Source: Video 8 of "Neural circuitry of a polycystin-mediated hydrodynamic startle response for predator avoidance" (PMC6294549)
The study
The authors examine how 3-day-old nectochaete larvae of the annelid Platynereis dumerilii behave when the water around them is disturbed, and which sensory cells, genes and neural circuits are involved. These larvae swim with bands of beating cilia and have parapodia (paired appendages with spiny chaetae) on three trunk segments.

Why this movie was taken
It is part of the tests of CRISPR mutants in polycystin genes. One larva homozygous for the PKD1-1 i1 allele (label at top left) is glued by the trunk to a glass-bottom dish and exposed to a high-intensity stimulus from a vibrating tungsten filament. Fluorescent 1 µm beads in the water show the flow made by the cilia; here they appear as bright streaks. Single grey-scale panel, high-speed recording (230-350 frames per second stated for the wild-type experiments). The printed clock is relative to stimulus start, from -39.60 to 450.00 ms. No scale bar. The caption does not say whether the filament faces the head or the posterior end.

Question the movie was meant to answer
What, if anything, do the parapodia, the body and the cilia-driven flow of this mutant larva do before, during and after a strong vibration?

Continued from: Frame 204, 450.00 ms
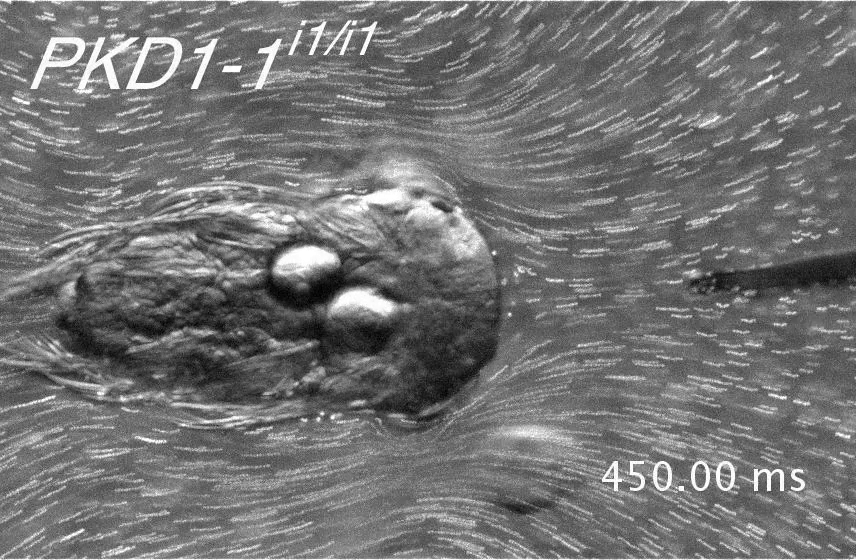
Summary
In this larva, multiciliated prototroch cells pump water tailward while muscles can raise the chaeta-bearing parapodia. In wild type, vibration-sensing collar receptor neurons, which express PKD1-1 and PKD2-1 [PMC12387772], mediate the startle; wild-type larvae in companion movies stop their ciliary flow and, when stimulated strongly, fan the chaetae and pull back the head.

Before stimulation (-39.60 ms), the mutant's prototroch draws beads toward the head and past both flanks, with the parapodia folded. By 3.60-32.40 ms, vibration disturbs the water before the body visibly moves, and beads beside the trunk slow to about half to two-thirds of their earlier step. From about 46.80 ms, and strongly at 61.20-104.40 ms, the larva is rocked along its axis together with a drop, probably of glue, on the dish, so the motion is passive. The rocking subsides by 133.20-190.80 ms, revealing an unshortened trunk and chaetae still swept back.

Net tailward drift beside the trunk is already about 80% of baseline between 147.60 and 190.80 ms and at baseline pace by 234.00 ms. Tracks stay hooked or wavy through 349.20 ms because vibration lingers over this steady current, then smooth out. By 450.00 ms, flow and posture closely resemble the baseline. Parapodial elevation never became visible. Failed PKD1-1-dependent sensing probably explains this, but downstream defects remain possible.

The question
The movie answers most of it. For the parapodia and body the answer is fairly clear: the mutant shows no parapodial elevation and no lasting shortening or bending, only passive rocking. Frames at -39.60, 32.40, 190.80 and 450.00 ms show this best. At 90.00 ms blur could hide a small, quickly reversed contraction, but the wild-type fan of chaetae showed through similar blur and lasted beyond 300 ms.

For ciliary flow, pumping is clear before the stimulus and again from about 150-190 ms. A weakly stimulated wild-type larva's beads stood still from about 66 to 240 ms, so a lasting arrest of that kind is absent here. Slowing at about 20-50 ms and unreadable flow until about 130 ms leave a shorter arrest unresolved. One mutant larva compared with single wild-type larvae cannot show that the mutation causes the missing startle.

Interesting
1. Beads beside the trunk slowed at 18.00-46.80 ms, before strong rocking, and were moving tailward again by about 150-190 ms. The cilia may have slowed briefly through a PKD1-1-independent input. Confidence is low, because stimulus-driven flow could hold beads back. Imaging ciliary beating directly, with and without blocking neural transmission, would test this.

2. The prototroch kept its baseline pace at 190.80-349.20 ms while vibration still bent bead tracks, whereas beads in the wild-type companions hardly drifted until about 250 ms. The mutant may be insensitive to the disturbance, or may recover faster. Confidence is high for the pumping, low for the cause. Graded stimuli in many wild-type and mutant larvae would separate these.

3. The larva and the drop on the dish rocked together, after the water had already been disturbed. Sensory cilia may therefore experience changing relative flow, not simply the filament's amplitude. Confidence is moderate, because camera or stage motion could contribute. Tracking beads relative to the body at higher speed, while imaging sensory-neuron calcium, would test which component matters.

